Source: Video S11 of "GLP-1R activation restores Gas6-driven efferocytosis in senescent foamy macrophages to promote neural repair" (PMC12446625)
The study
The authors expose mouse bone marrow-derived macrophages to myelin debris, as after spinal cord injury, and test how the GLP-1 receptor agonist exendin-4 and the Axl ligand Gas6 affect senescence and efferocytosis (uptake of apoptotic cells).

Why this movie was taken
It is one of a set comparing treatments. If it is S11, the macrophages received myelin debris (1 mg/mL, 12 h), exendin-4 (400 nM), lentiviral shRNA against Gas6, and added recombinant Gas6 (500 ng/mL); this condition is not printed on the frames. They were co-cultured with mouse cortical neurons made apoptotic with staurosporine. Imaging is label-free optical diffraction tomography of live cells: one grey panel, no fluorescent marker, and no structure labelled. The printed clock runs from 00:00:00 to 01:20:00 (80 min), with about 21 distinct images, so roughly 4 min apart (inferred). Scale bar 5 µm.

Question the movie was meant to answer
How do macrophages in this condition behave towards apoptotic neurons over 80 min, and is any apoptotic cell taken up?

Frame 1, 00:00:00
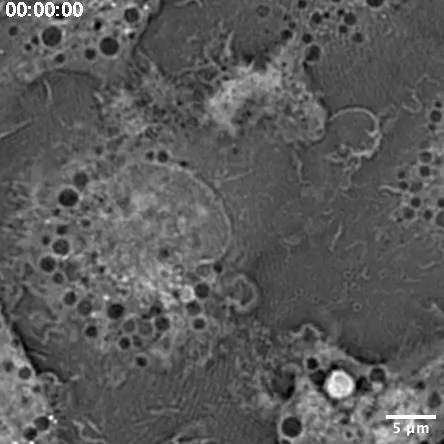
These are spread macrophages, phagocytes that clear dying cells by recognising exposed phosphatidylserine, directly or through bridging molecules. Gas6 bridges that lipid to Axl, and receptor signalling then drives actin to wrap membrane around the corpse, which is sealed into a phagosome and digested by lysosomes. If this is the rescue condition, myelin-loaded, exendin-4-treated cells had their own Gas6 knocked down and received recombinant Gas6, so the test is whether external ligand supports uptake.

Contrast here follows refractive index, so dense, dry material stands out from watery compartments. The central macrophage lies flat, with a nucleus roughly 13 µm across and many low-index vacuoles of 1–2 µm crowded beside it. These are probably fluid-filled macropinosomes or endolysosomes, since lipid-rich myelin would usually have a high index. Its thin margin raises a curled fold about 4 µm wide near the nucleus, and a larger curved fold stands beside the granular cytoplasm above; both resemble ruffles or open cups, and neither holds obvious dense cargo. The neighbouring macrophage below contains or overlies a compact, high-index body of about 2.7 µm, possibly an apoptotic fragment or condensed myelin. It is too small for a whole neuron, and one frame cannot show whether it is already internalised.

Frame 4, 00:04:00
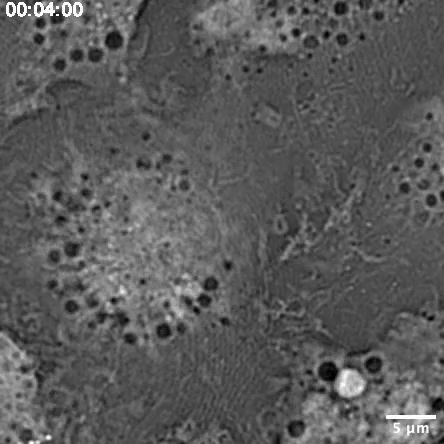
The macrophages are remodelling their surfaces quickly, but no new apoptotic cell is visibly taken up. Both curled folds, beside the central nucleus and beside the upper granular cytoplasm, are gone within 4 min, while thin, branching ridges now cross the flat margin to the right of the central cell. Such fast turnover fits actin-driven ruffles, which in other macrophages rise and then collapse or seal into macropinosomes within minutes. No fold-sized vacuole remains where they stood, so closure is unproven.

The upper cell's dense granular cytoplasm has drawn away from the central cell, leaving a thin sheet, so this cell is probably shifting its body or retracting. In the central cell the vacuoles have rearranged around the nuclear region, whose edge has blurred, perhaps because the optical section now cuts it at another height.

The lower neighbour's dense body has shifted only about 1 µm and stays compact beside a vacuole of roughly 2 µm. This favours cargo held by the cell, but does not prove internalisation.

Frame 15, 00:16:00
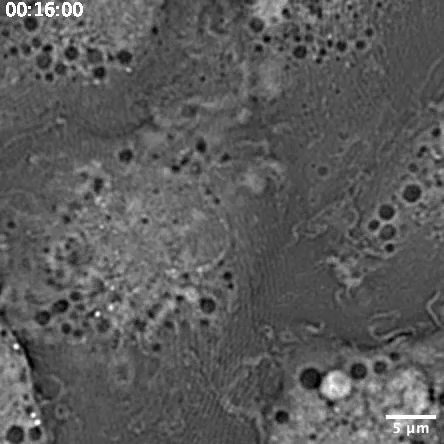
The macrophages keep ruffling and redistributing their endosomal compartments, but still show no new capture of an apoptotic cell. Above the flat margin between the central and right-hand cells, a meshwork of ridges gives way by 00:12:00 to tall, branching folds, which are gone at 00:16:00. Each pattern lasts about one 4-min interval, supporting rapid actin turnover, and the folds surround no corpse.

The right-hand macrophage then pushes vacuole-rich cytoplasm several micrometres toward the central cell, behind a small ruffled edge. Some of its vacuoles now reach nearly 2 µm; fusion or fluid uptake could explain this, as could a different optical section. In the central cell, vacuoles lining the left side have regrouped toward the lower left, probably by microtubule transport and cell reshaping.

In the lower neighbour, the dense body and its adjacent vacuole have moved about 1.5 µm together. This strengthens the case for internal cargo, but it has not visibly shrunk, so digestion is not evident.

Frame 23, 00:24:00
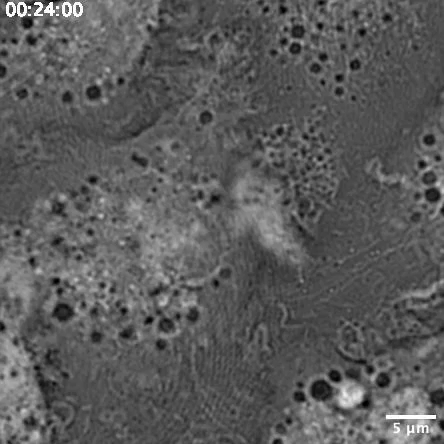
The macrophages now concentrate surface activity between the central and right-hand cells, probably taking up fluid. Curved ridges stand there at 00:20:00 beside a diffuse, high-index mass, and by 00:24:00 a patch of closely packed compartments, most under 1 µm, occupies nearly the same place. Collapsing ruffles sealing many small macropinosomes would explain this, although a lacework of membrane folds could look similar. The adjoining mass has lengthened to about 10 µm. It is probably a tall fold or thick cytoplasm above the focal plane; an apoptotic neuron settling there is possible, but no rounded corpse or enclosing cup is visible.

The right-hand macrophage reverses its advance, withdrawing its vacuoles about 5 µm. Thin, straight strands on the vacated side resemble retraction fibres.

In the lower neighbour, more low-index vacuoles gather around the dense body. This would suit endolysosomes approaching a phagosome, but fusion is not visible. Its softer outline could reflect focus rather than digestion.

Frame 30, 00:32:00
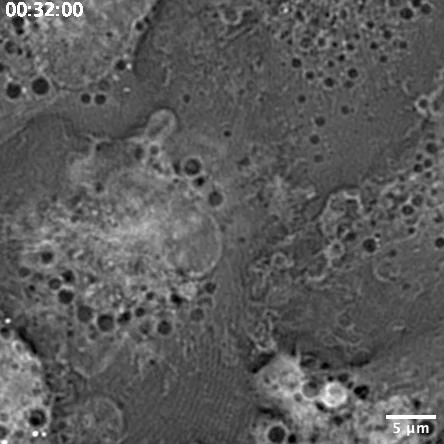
The macrophages keep building and dismantling surface folds, with no completed capture. Between the central and right-hand cells, the diffuse mass becomes a rounded, granular body about 5 µm wide at 00:28:00, bordered by branching folds. By 00:32:00 only faint ridges remain, with no corpse-sized phagosome nearby. Digestion would not normally erase it in 4 min, so it was probably a collapsing ruffle, or an apoptotic fragment that drifted off or left focus. The closely packed compartments also fade, leaving a few separate vacuoles near their former place; macropinosome fusion is possible but unseen.

The right-hand macrophage again pushes vacuole-rich cytoplasm toward the central cell behind a ruffled front, so its earlier withdrawal was temporary.

The lower neighbour raises and loses a curled cup about 4 µm wide without dense cargo, then piles up spiky, vacuole-containing cytoplasm beside its dense body, probably by contracting its edge. That body's rim is slightly brighter than its core, but the contrast was stronger at 00:08:00 and 00:12:00, so this look is not new and does not show breakdown.

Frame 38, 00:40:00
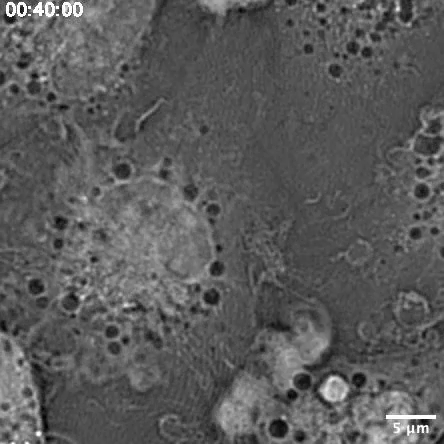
The lower neighbour is now the most active macrophage, pushing thick cytoplasm toward the central cell, probably by local actin assembly and contraction. Its spiky pile becomes a broad lobe by 00:36:00, then splits into two by 00:40:00; one carries a curved, sheet-like rim about 6 µm across. This could be a ruffle or a cup around dense material, but no separate corpse is seen entering it. Its cargo-like body stays about 2.6–2.7 µm wide and its internal contrast has hardly changed since 00:32:00, so nothing suggests breakdown.

The right-hand macrophage withdraws its vacuoles again by about 5 µm. One irregular low-index compartment now spans nearly 3 µm, perhaps through macropinosome fusion. On the flat margin, a lobed body and curved ridges appear at 00:36:00 and vanish by 00:40:00, again fitting ruffles.

A dense mass about 7 µm wide enters above the flat margin at 00:40:00. The upper macrophage held dense, granular cytoplasm near this place during the first 12 min, so a returning lobe is the likelier reading; its cut-off outline still leaves an apoptotic neuron possible.

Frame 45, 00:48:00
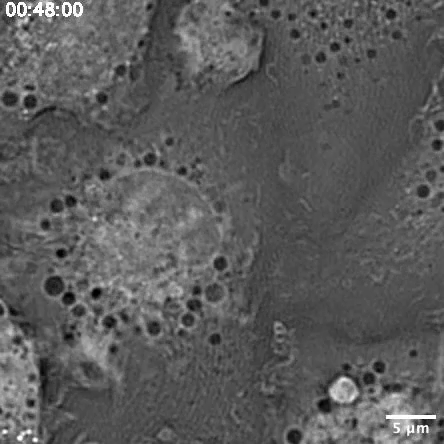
The macrophages let the latest folds collapse, again without visible engulfment. The lower neighbour's two lobes shrink to a patch about 3 µm wide by 00:44:00, while long ridges and a fan-like fold rise along its border with the right-hand cell. By 00:48:00 these are gone, leaving a short column of small, rimmed compartments. The curved rim was therefore probably a ruffle rather than a closing phagocytic cup; the column may be sealed macropinosomes or leftover folded membrane.

The dense body stays near 2.7 µm and highly refractive as vacuoles change places around it, so digestion is still not evident.

The mass above the flat margin develops a curled rim, then broadens to about 9 µm with granular texture and small dark compartments. This favours a lobe of living macrophage over a compact apoptotic neuron, though a degrading corpse remains possible.

In the central cell, a roughly 2 µm vacuole beside the nucleus is replaced by a paler one nearby, perhaps through concentrating contents or a focus change.

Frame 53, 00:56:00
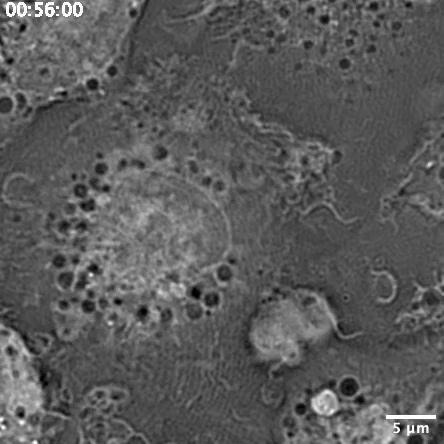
The macrophages turn over their largest protrusions again, and one new mass is the best candidate for contact with a dying cell, though uptake is not shown. Where the column of compartments stood, an angular, granular body about 9 µm long appears by 00:52:00, tethered to ridges and folds. By 00:56:00 it has rounded into two lobes, with a curved membrane rim along one side. A large ruffle contracting into thick cytoplasm would explain this; a macrophage gripping an apoptotic neuron is possible, but no cup encloses it.

The mass above the flat margin narrows, then disappears, leaving a lacework of ridges that reaches along the margin. This further supports a macrophage lobe over a corpse. Several C-shaped folds about 3 µm across now stand elsewhere, resembling open macropinocytic cups without dense cargo.

In the lower neighbour, the dense body moves roughly 2 µm beside a vacuole of similar size, without shrinking, so digestion remains undemonstrated.

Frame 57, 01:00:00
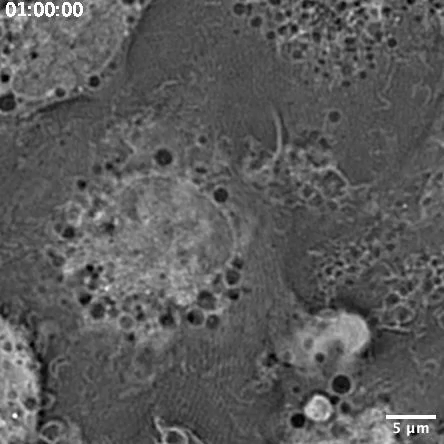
The two-lobed mass now looks like part of the lower neighbour's own cytoplasm, which makes a captured neuron less likely but not excluded. Within 4 min the mass shifts about 4 µm toward the right-hand cell and loses its curved membrane rim. It becomes a smooth, dense crescent around paler cytoplasm with several round vacuoles like the macrophages' own, and its lower side blends into the vacuole-bearing region of the lower neighbour. Contracting cortical actin could produce such a thick lobe; alternatively, the smooth part could be an apoptotic fragment pressed against the cell. No closed phagosome surrounds it.

The right-hand macrophage's thin margin fills with closely packed small compartments, now about 8 µm closer to the central cell. They resemble the patch at 00:24:00 and may be newly sealed macropinosomes or a lacework of folds; the cell's larger vacuoles have not come with them, so this is not clearly an advance of its body. In the central cell, fewer vacuoles line the left side, through transport or a different optical section. The older dense body and its neighbouring vacuole drift about 1 µm, with no visible shrinkage.

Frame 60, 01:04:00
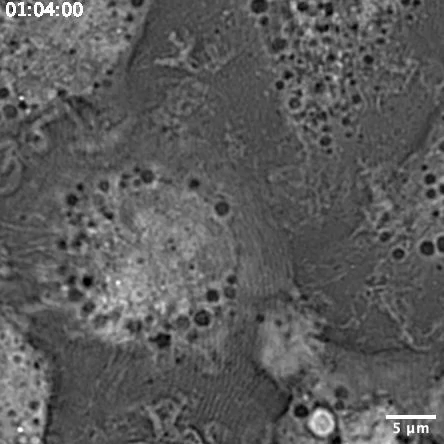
The lower neighbour swings its thick lobe back toward the central cell, which argues further against a captured neuron. Within 4 min the smooth, dense crescent is gone. In its place, about 5 µm nearer the central cell, is a diffuse, granular mass with a spiky fringe, joined to the lower neighbour at its base. A corpse would rarely lose a dense outline so fast, so this is probably a ruffling protrusion driven by actin, although a fragment leaving focus remains possible.

The dense body keeps its size but again shows a bright rim and paler core; this look has reversed before, so it is weak evidence of digestion.

The upper macrophage extends its vacuole-rich cytoplasm about 6 µm toward the right-hand cell, where the lacework of folds has dissolved. The right-hand macrophage now advances its vacuole-rich body: round vacuoles of about 1 µm and more, out of view at 00:56:00 and 01:00:00, now stand up to 6 µm inside the visible margin. The packed small compartments ahead of them have cleared to faint ridges, perhaps by flattening, fusing or moving inward, so the margin empties as the cell body comes forward.

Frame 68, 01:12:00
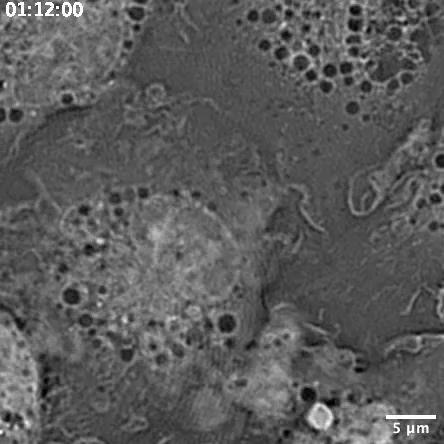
The lower neighbour pushes its thick lobe farther along the central cell's margin, and the lobe looks increasingly like living macrophage. It elongates to about 10 µm by 01:08:00, dense and fairly smooth, then by 01:12:00 broadens into granular cytoplasm with several small round vacuoles at its tip. A corpse would not normally extend and gain vacuoles this way, so this is probably an actin-driven protrusion filled by flowing cytoplasm; no phagocytic cup forms.

The upper macrophage withdraws its vacuole-rich cytoplasm about 6 µm by 01:08:00. By 01:12:00 it shows larger rimmed vacuoles and an irregular low-index compartment of 3–4 µm. Macropinosome fusion or swelling would fit, though a different optical section could contribute. The right-hand cell draws its vacuoles back about 4 µm by 01:08:00, reversing its latest advance, and raises long looped ruffles, again without cargo.

The dense body now measures about 2.5 µm, slightly less than the 2.7 µm at the start. Slow breakdown could do this, but so could a section away from its widest plane. Its angular outline, already present around 00:40:00, hints at stiff, condensed material such as myelin lipid rather than a soft fragment, but shape alone cannot settle it.

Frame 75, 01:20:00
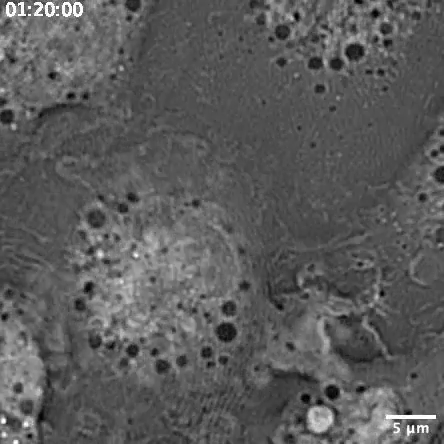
The macrophages finish the movie still ruffling and reshaping their vacuoles, with no visible capture of an apoptotic cell. The lower neighbour's lobe shrinks to a rounded, granular mound about 4–5 µm wide by 01:16:00, then spreads by 01:20:00 into a broad sheet edged by branching ridges. Such reversible change favours actin-driven protrusion over a corpse being digested.

The dense body, now about 2.5–2.6 µm, becomes rounder again, so its angular outline was not a lasting change and says little about its contents. It was present from the start, so its uptake was never seen. It has lost less than a tenth of its starting diameter, which slow breakdown or a shifted optical section could explain, so digestion is not demonstrated.

The upper macrophage's irregular compartment is gone by 01:16:00, and a round vacuole of nearly 2 µm lies nearby, perhaps through rounding or fusion, or a focus change. The central cell's vacuoles now form a looser ring around its nuclear region.

Over 80 min, these cells show vigorous membrane activity but no demonstrated efferocytosis; one field cannot show whether Gas6 restores it.

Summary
Macrophages clear dying cells by recognising exposed phosphatidylserine, partly through Gas6 bridging it to Axl, then wrapping the corpse in actin-driven membrane and digesting it in lysosomes. Here the membrane activity that could begin such uptake is busy, but without a visible meal. From 00:00:00 the cells raise curled folds that vanish within about 4 min. Closely packed small compartments at 00:24:00 probably reflect collapsing ruffles or macropinosomes. The right-hand macrophage repeatedly advances and withdraws its vacuole-rich cytoplasm. A lobe above the flat margin appears at 00:40:00, where the upper macrophage held dense cytoplasm at the start, and is gone by 00:56:00. A dense, two-lobed mass stands beside the lower neighbour at 00:56:00 and becomes a crescent at 01:00:00, a spiky mass at 01:04:00 and a ridged sheet by 01:20:00, so it is probably that cell's living protrusion. Throughout, the lower neighbour keeps a dense body that narrows only slightly, from about 2.7 to 2.5–2.6 µm. The central macrophage stays spread while its vacuoles regroup around its nucleus.

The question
The movie answers partly. It shows behaviour clearly: the macrophages ruffle, extend lobes and rearrange vacuoles for 80 min. It shows no complete sequence of contact, cup closure and internalisation of an apoptotic neuron. In a companion movie (mmc13), a compact, textured cell about 10 µm across, probably dying, keeps its outline for 8 min before a macrophage spreads over it; no mass here stays that stable or is covered in that way. The closest candidate, at 00:56:00–01:00:00, is never enclosed and changes shape like living cytoplasm by 01:20:00. The dense body, present from 00:00:00 to 01:20:00, may be earlier uptake, but its origin and internal position are unproven. Uptake outside the focal plane or field could be missed. No neuron is labelled, the condition is inferred, and one field without identified controls cannot show whether Gas6 restores efferocytosis.

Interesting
1. The dense body loses less than a tenth of its diameter in 80 min while vacuoles change places around it. It could be cargo stalled or digested very slowly, or indigestible myelin lipid. I am confident of its persistence, but not of its identity, and the small narrowing could be a change of optical section. Labelled myelin and neurons, with LAMP1 and a pH sensor, would test this.

2. Ruffles give way to closely packed small compartments at 00:24:00, and a similar patch stands at 01:00:00. This may be bulk macropinocytosis, using actin and membrane without binding corpses. Ruffling alone does not prove it: in other macrophages, blocking PI3-kinase leaves ruffles that fold over but never seal [PMC8355319]. I am moderately sure of rapid ruffling, less so of sealing. Fluorescent dextran uptake, an actin reporter and EIPA (a macropinocytosis inhibitor), imaged every few seconds, would test it.

3. The right-hand macrophage brings its vacuoles forward at 00:16:00, 00:32:00 and 01:04:00, and has drawn them back by 00:24:00, 00:40:00 and 01:08:00. Cycles of protrusion and contraction, perhaps at cell contacts, could explain this. The reversals are fairly clear; a regular rhythm is not. Longer, faster imaging with actin and myosin reporters, with and without myosin inhibition, would help.

